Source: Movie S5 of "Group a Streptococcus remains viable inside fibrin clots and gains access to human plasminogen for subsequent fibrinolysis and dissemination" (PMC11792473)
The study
The authors enclose Streptococcus pyogenes (group A Streptococcus, GAS) in fibrin clots made from human fibrinogen and thrombin, film them live, and test how bacterial streptokinase and human plasminogen affect the bacteria and the clot.

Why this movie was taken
It follows wild-type bacteria enclosed in a clot. The strain is AP53 (R+S-), a skin-tropic clinical isolate with a naturally inactive CovS sensor. Bacteria were mixed with fibrinogen, thrombin was added, the clot was left 1 h at 37°C, and bacteria outside the clot were washed away before filming at 37°C in 5% CO2. The paper's live imaging used Todd-Hewitt broth, a nutrient-rich medium. The caption does not say whether plasminogen was added here, so this is unsure. Single greyscale panel, apparently transmitted light (probably DIC, as in related movies); no fluorescent marker is shown. 61 frames, 10 min apart, clock 0 to 600 min. Scale bar 50 µm.

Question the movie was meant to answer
Does the amount of bacteria in the fibrin clot change over 10 h, and if so, how?

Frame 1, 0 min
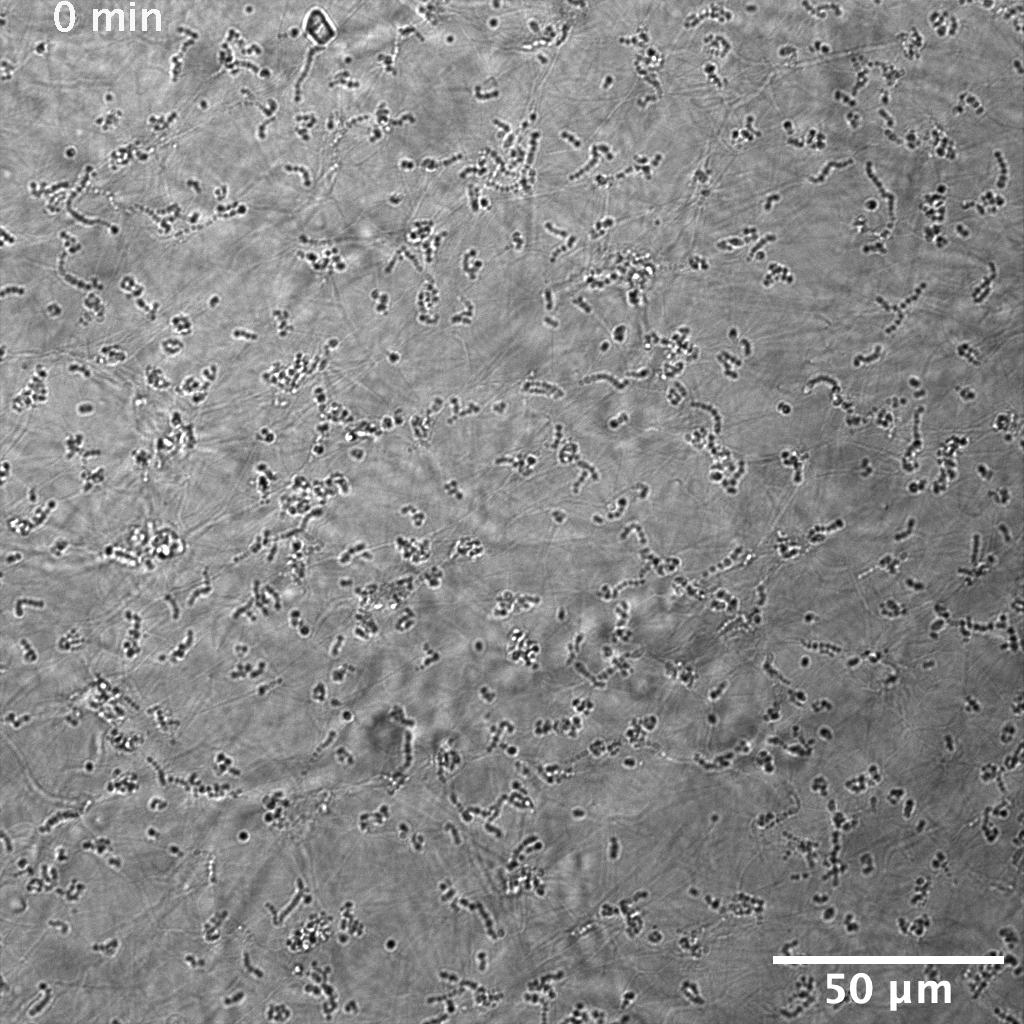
Group A Streptococcus is held here in a human fibrin gel. Thrombin cleaved fibrinogen to fibrin, which polymerised around the bacteria into a fibre mesh. The cocci are non-motile and divide in successive parallel planes, with daughters often staying joined, so growth should lengthen chains and build local clusters unless the cells come free. Known from other work, the bacteria secrete streptokinase, which binds human plasminogen and makes it an active protease without cutting it; plasmin then digests fibrin. AP53 also carries a plasminogen-binding M protein, and loss of CovS function shifts virulence gene expression, including that of capsule and secreted factors. Streptokinase does not digest fibrin by itself, so the uncertain presence of plasminogen matters. The movie tests whether trapped bacteria multiply, stay constant, or are lost as the clot persists or dissolves.

At the start, the clot is intact and sparsely colonised. Single cocci, pairs, short chains and small clumps are scattered through it, with wide cell-free areas between them. Fine fibres cross those areas, some converging on clumps, which suggests that the bacteria are attached to or caught in the mesh. No cleared zones surround the bacteria, so there is no visible lysis yet. One frame cannot show which cells are alive or dividing.

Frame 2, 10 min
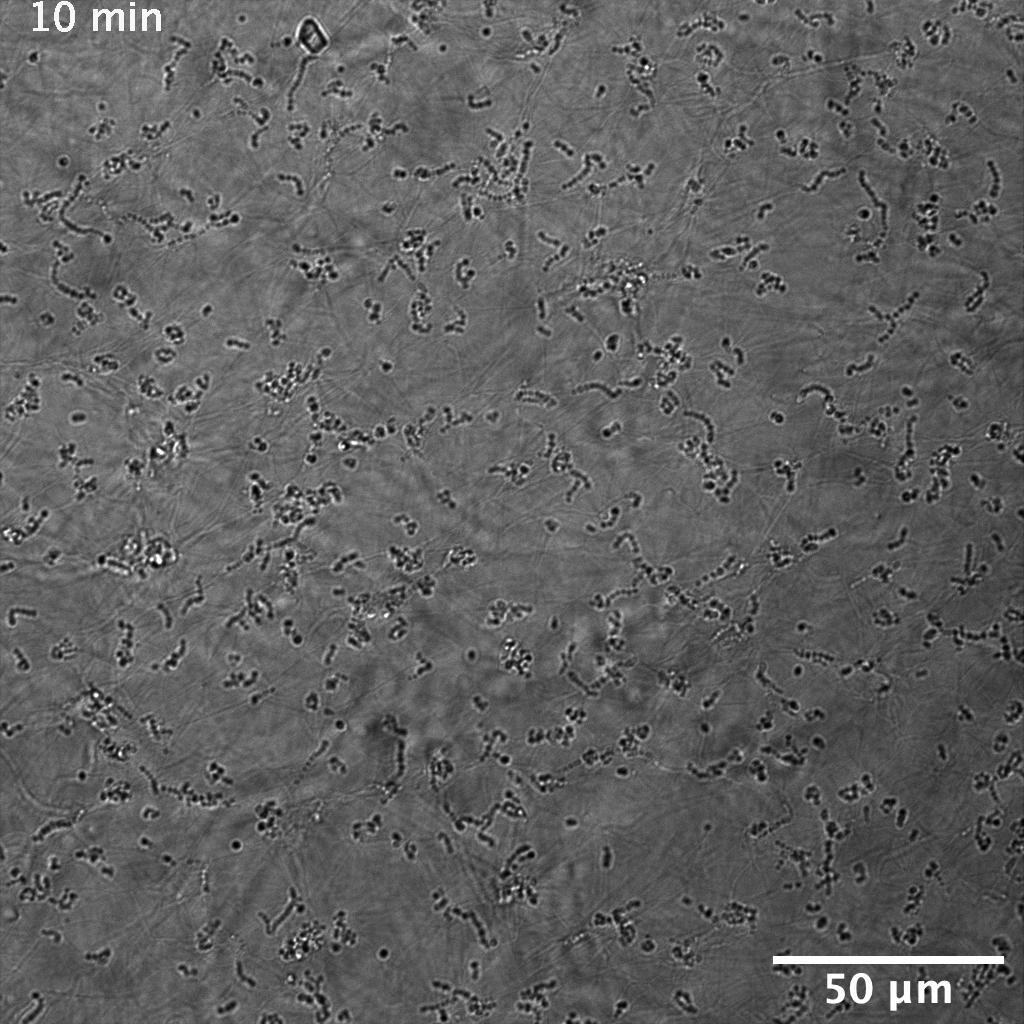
The fibrin mesh is holding the bacteria in place, and over these 10 minutes neither growth nor clot breakdown is visible. Individual cocci, pairs, bent chains and clumps keep the same shapes and the same spacing from their neighbours; cells and fibres all shift together by about 2.5 µm, which looks like stage drift or movement of the whole gel. A free coccus about 1 µm across would diffuse tens of micrometres in this time, so even the single cells must be held, probably by fibrin, although some could be stuck to the dish surface.

No clear gain of cells along the chains can be made out. A thin beaded chain beside one large clump becomes clearer, but it was already faintly present in the same place, so this is a change of focal plane, not growth. The lack of growth does not show dormancy: known from other work, streptococci in rich broth at 37°C need roughly 30 to 60 minutes to double, and cells may still be adapting after washing. The fibres still span the gaps and run into clumps, so any plasmin activity has not yet visibly opened the mesh.

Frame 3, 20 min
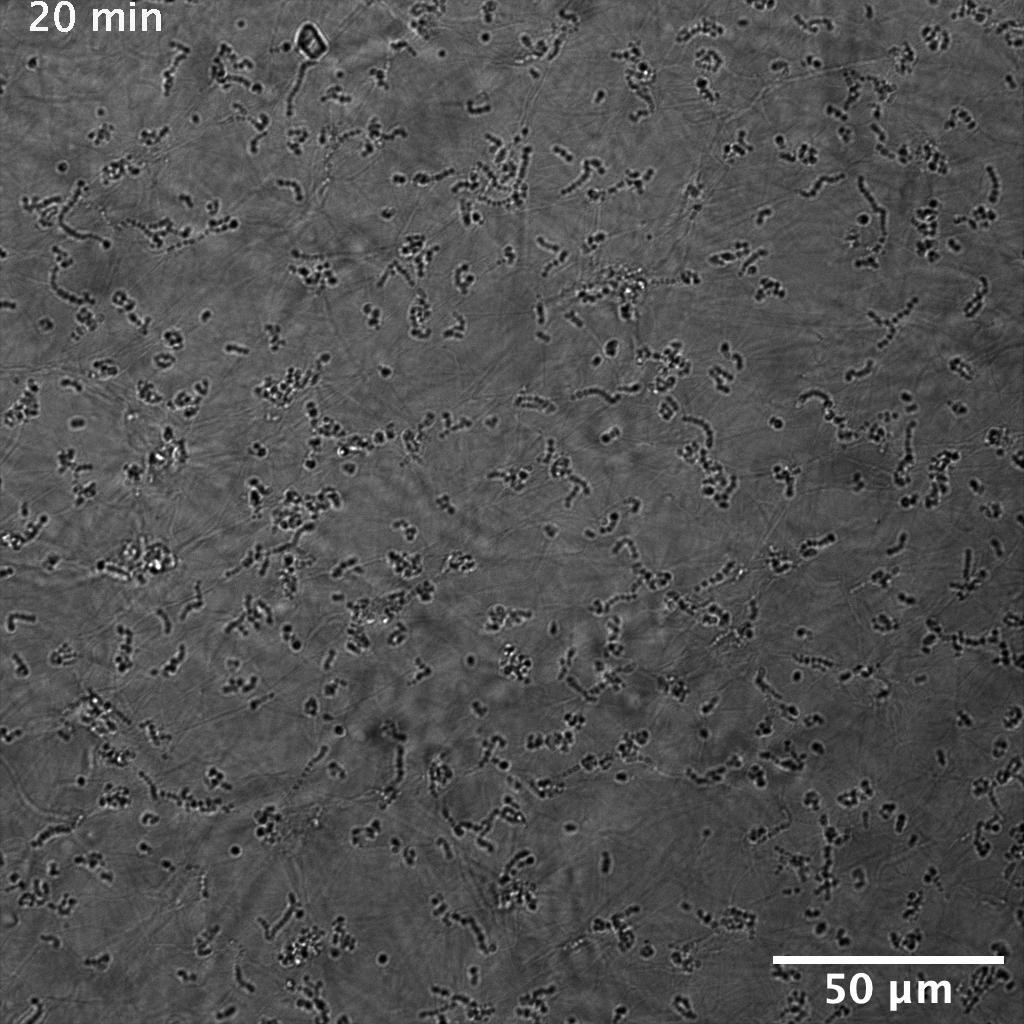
The bacteria stay fixed in an intact fibrin mesh, with still no visible growth, release or clot breakdown. Chains and clumps keep their bends, lengths and neighbours, and fibres still cross the gaps between them. Isolated single cocci and pairs also remain in place, which supports the idea that they are held rather than merely settled loosely.

The lack of lengthening now says a little more about growth. A population doubling every 40 minutes would add about a fifth to its mass in 10 minutes, so a straight 8 µm chain should gain roughly 1.5 µm. The well-focused chains show no clear gain of that size, so most cells are probably still in lag or growing slowly, perhaps adjusting to fresh medium after clotting and washing. Cell wall growth too small to resolve, or growth out of the focal plane, could still be under way.

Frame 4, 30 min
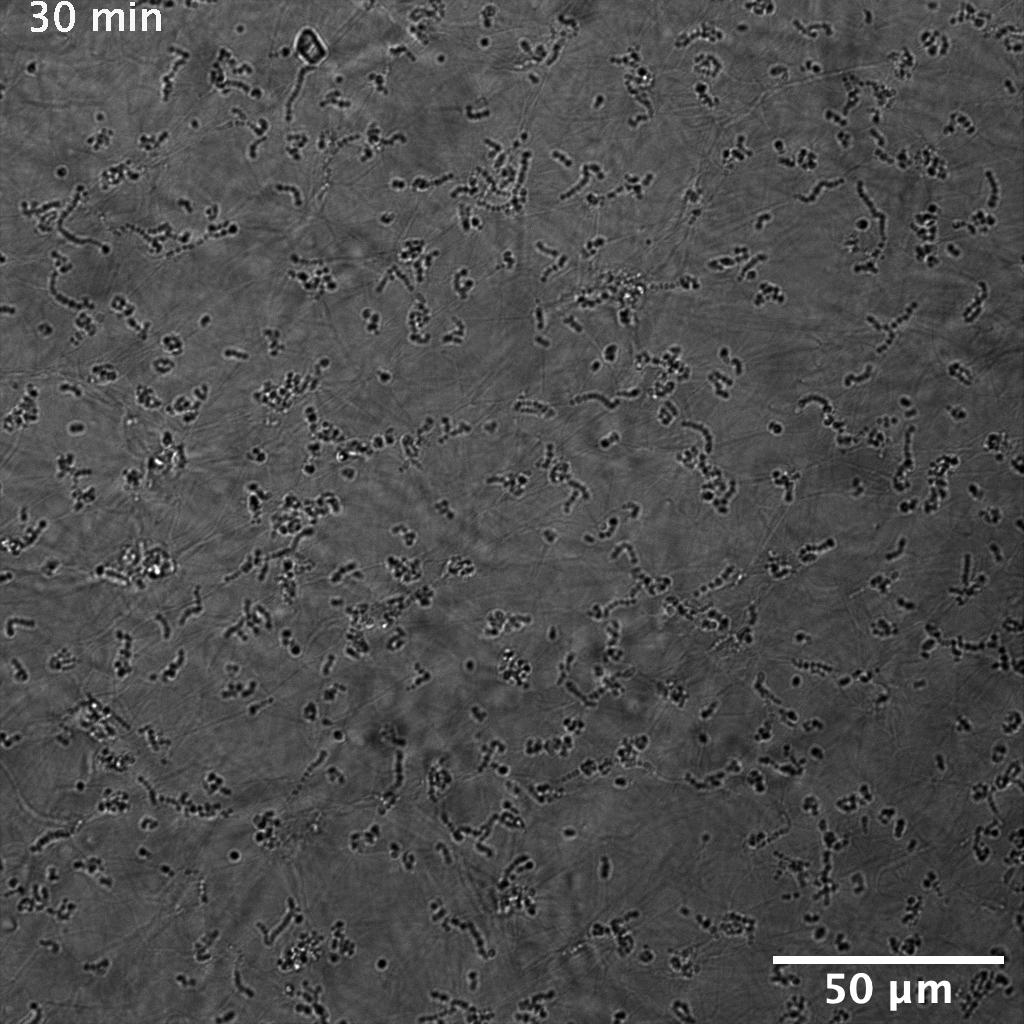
The bacteria remain held in an intact fibrin mesh, with no clear growth, release or clot breakdown over these 10 minutes. Single cocci, pairs, chains and clumps keep their shapes and neighbours, apart from a small shared shift, and fibres still cross the gaps between them.

The case for lag or slow growth is stronger now. With a 40-minute doubling time, half an hour of steady growth would have added about two-thirds to the bacterial mass, yet no chain has visibly lengthened in any interval so far. Nutrient depletion while the clot formed, or the washing that followed, could have delayed growth, but this is a guess, and some cells may not be viable.

The persistent fibres also argue against strong plasmin activity so far. Either plasminogen is absent, or this sparse population has not yet made enough streptokinase to activate it; the movie cannot separate these. Partial cutting of fibrin strands could still go unseen.

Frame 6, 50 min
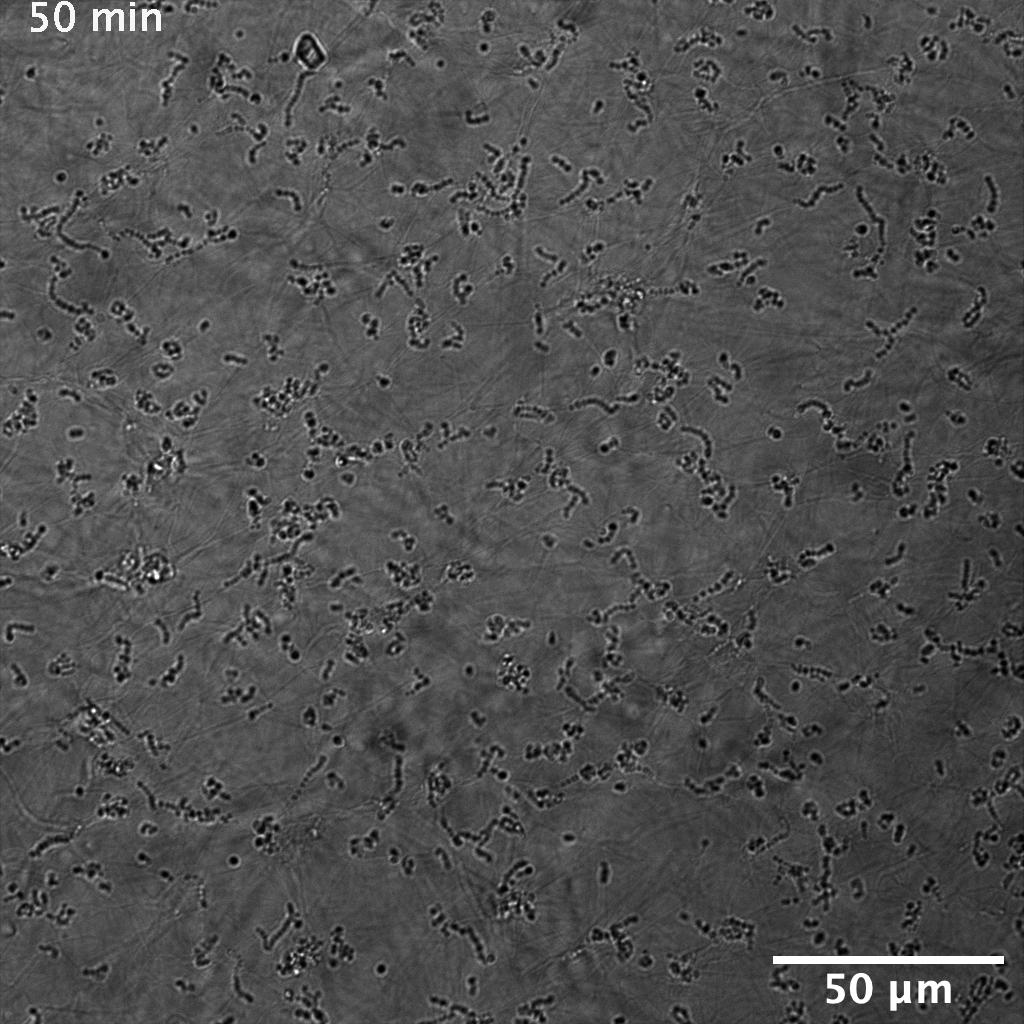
The fibrin mesh still holds the bacteria in place, and these 20 minutes bring no visible growth, release or clot breakdown. Single cocci, pairs, bent chains and clumps can be matched one to one across the interval, and fibres still run between them with no cleared zones.

The longer gap makes this a stricter growth test. At a 40-minute doubling time, an 8 µm chain would gain about 3 µm, roughly three cocci, yet the well-focused chains show no such gain. Those cells are therefore not in fast growth. They are probably in lag: known from other work, cells taken from stationary culture can need an hour or more in fresh broth to rebuild ribosomes and resume division. Non-viable cells or poor nutrient supply remain possible, and only later growth would distinguish a delay from a lasting arrest.

Little streptokinase may have accumulated from such inactive cells, so the intact mesh still does not tell us whether plasminogen is present.

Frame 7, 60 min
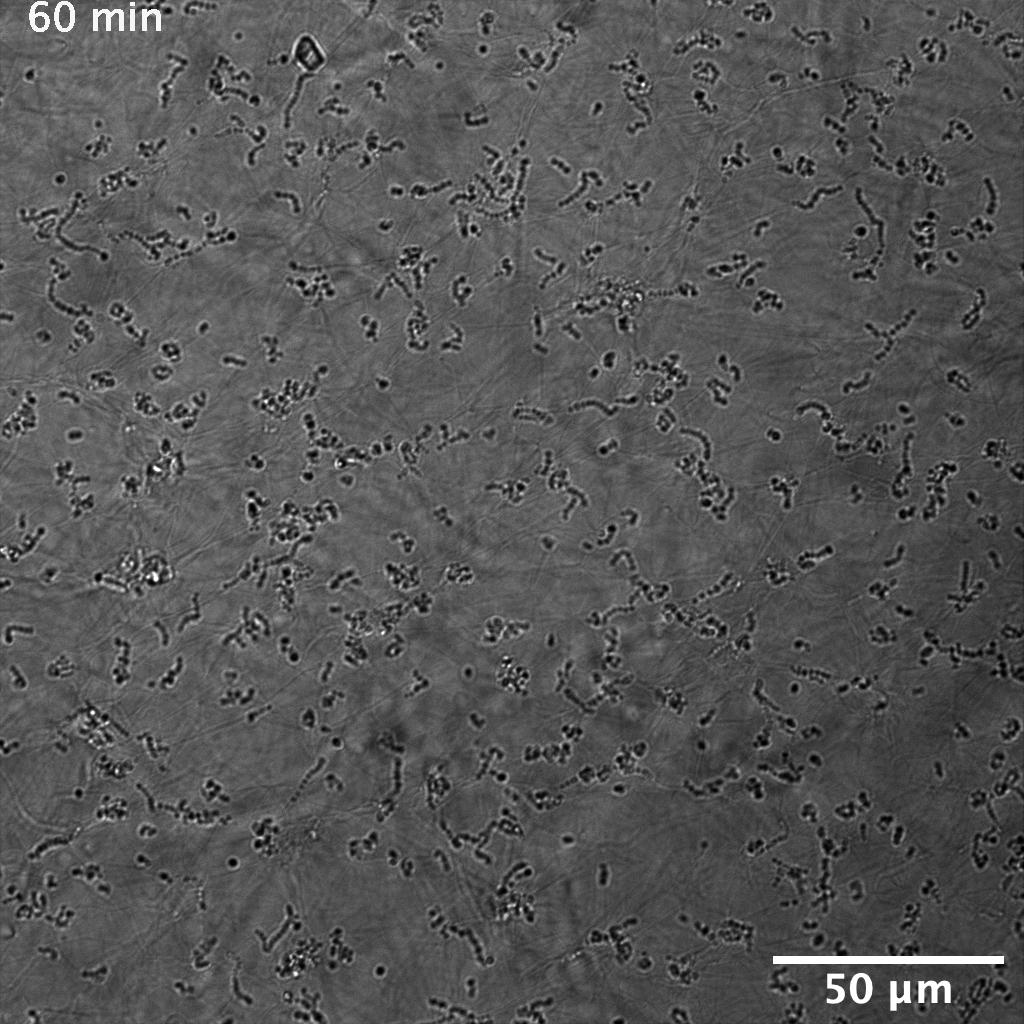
The bacteria are still held in an intact fibrin mesh, and this interval adds no visible growth, release or lysis. Single cocci, pairs, chains and clumps keep their forms and neighbours, and fibres still link many of them, so the amount of bacteria in the clot is essentially unchanged.

An hour at a steady 40-minute doubling time would have nearly tripled the bacterial mass, so the lack of obvious lengthening in any interval points to a delay shared by most cells. Cold alone is an unlikely cause, because the clot had already spent an hour at 37°C before filming. More probably the cells had few nutrients while the clot formed and began adapting to rich medium only after washing, though poor viability is not excluded.

Washing would also have removed some unbound streptokinase, and any plasminogen not bound to fibrin or bacteria, so plasmin activity may have to build up again as the cells resume secretion.

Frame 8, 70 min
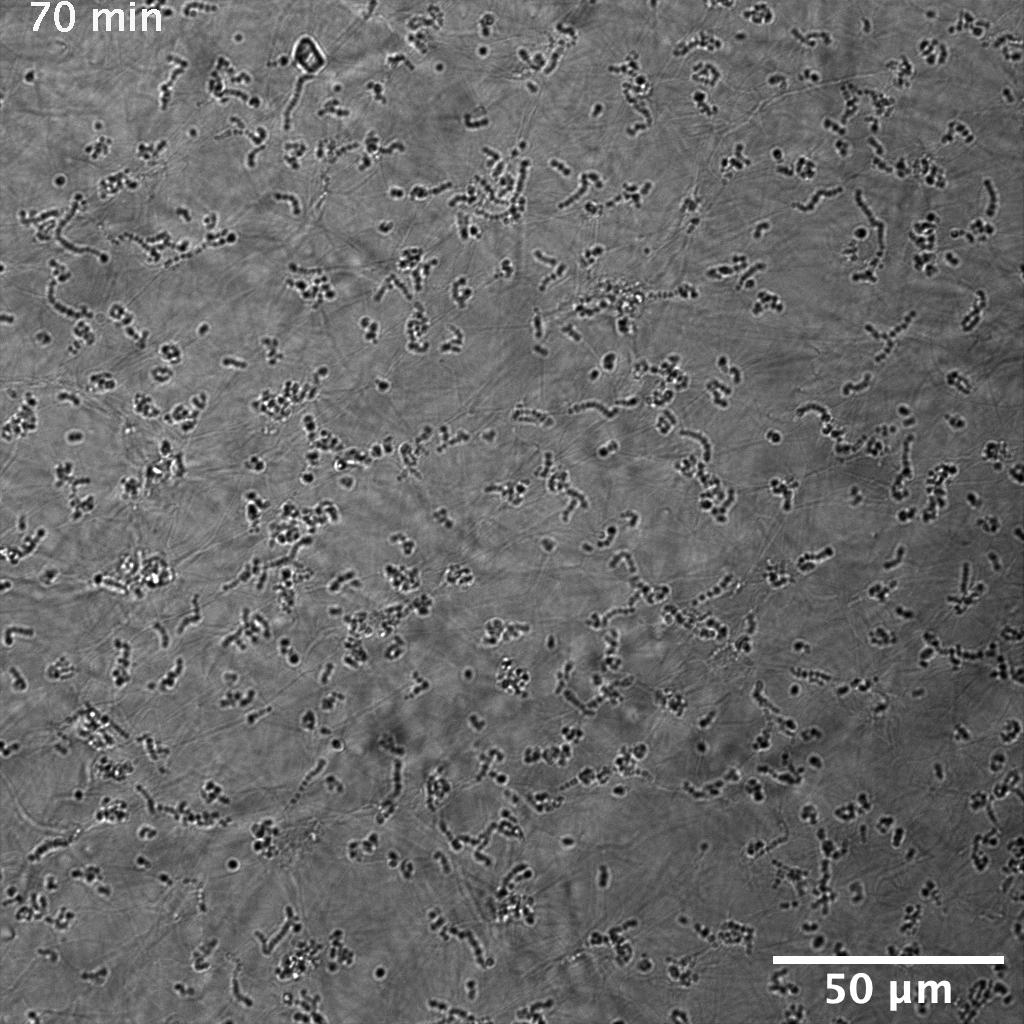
The bacteria are still held and not visibly growing, and the fibrin mesh stays intact. Isolated cells are a useful test here, because a coccus resuming growth would first elongate and then divide into a pair. The well-focused single cocci and pairs near the long branched chains keep their outlines, and the chains themselves keep the same bends and ends. The slight overall brightening is a change in illumination, not in cell or clot density.

Counting the hour of clotting, these cells have now been at 37°C for at least 130 minutes, but only the filmed part was probably in rich broth. A prolonged lag is still the simplest reading, though lasting arrest or poor viability becomes somewhat harder to set aside. Fine fibres still reach the clumps, where secreted streptokinase should be most concentrated, so there is no visible sign of local plasmin digestion either.

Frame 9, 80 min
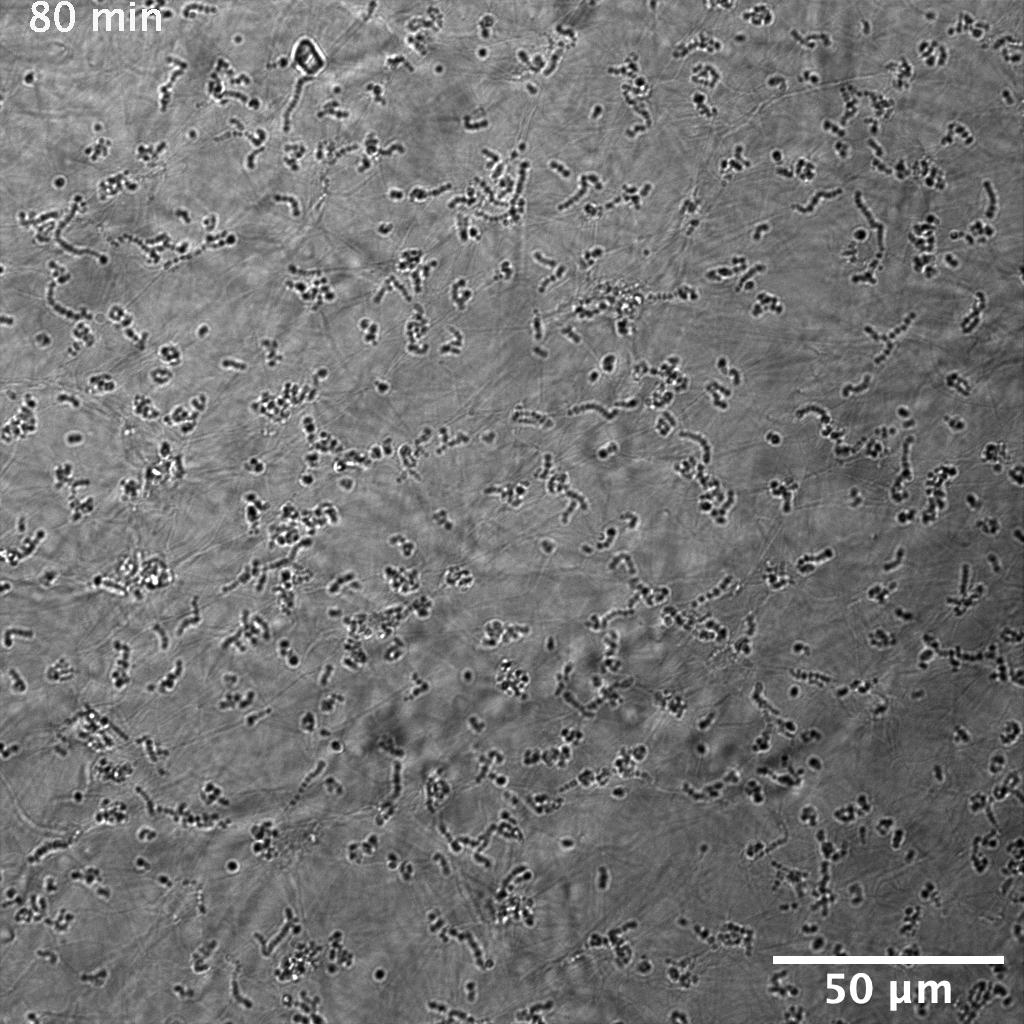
The system did not visibly change: the bacteria are still held in an intact fibrin mesh, with no clear growth, loss or clot breakdown. The long curved chains keep their bends and ends, nearby pairs and single cocci keep their outlines and spacing, and no new cells appear in the gaps.

The fixed spacing also bears on the fibrin itself. Known from other work, fibrin fibres often carry tension and recoil when cut, so plasmin severing load-bearing strands should shift or loosen individual clumps before open holes appear. Here the fibres converging on clumps keep their directions, and neighbouring clumps do not move relative to one another. Extensive local cutting is therefore unlikely, though slow thinning of fibres would be missed.

Most cells are probably still in a long lag, but lasting arrest or poor viability remains possible until some chains lengthen.

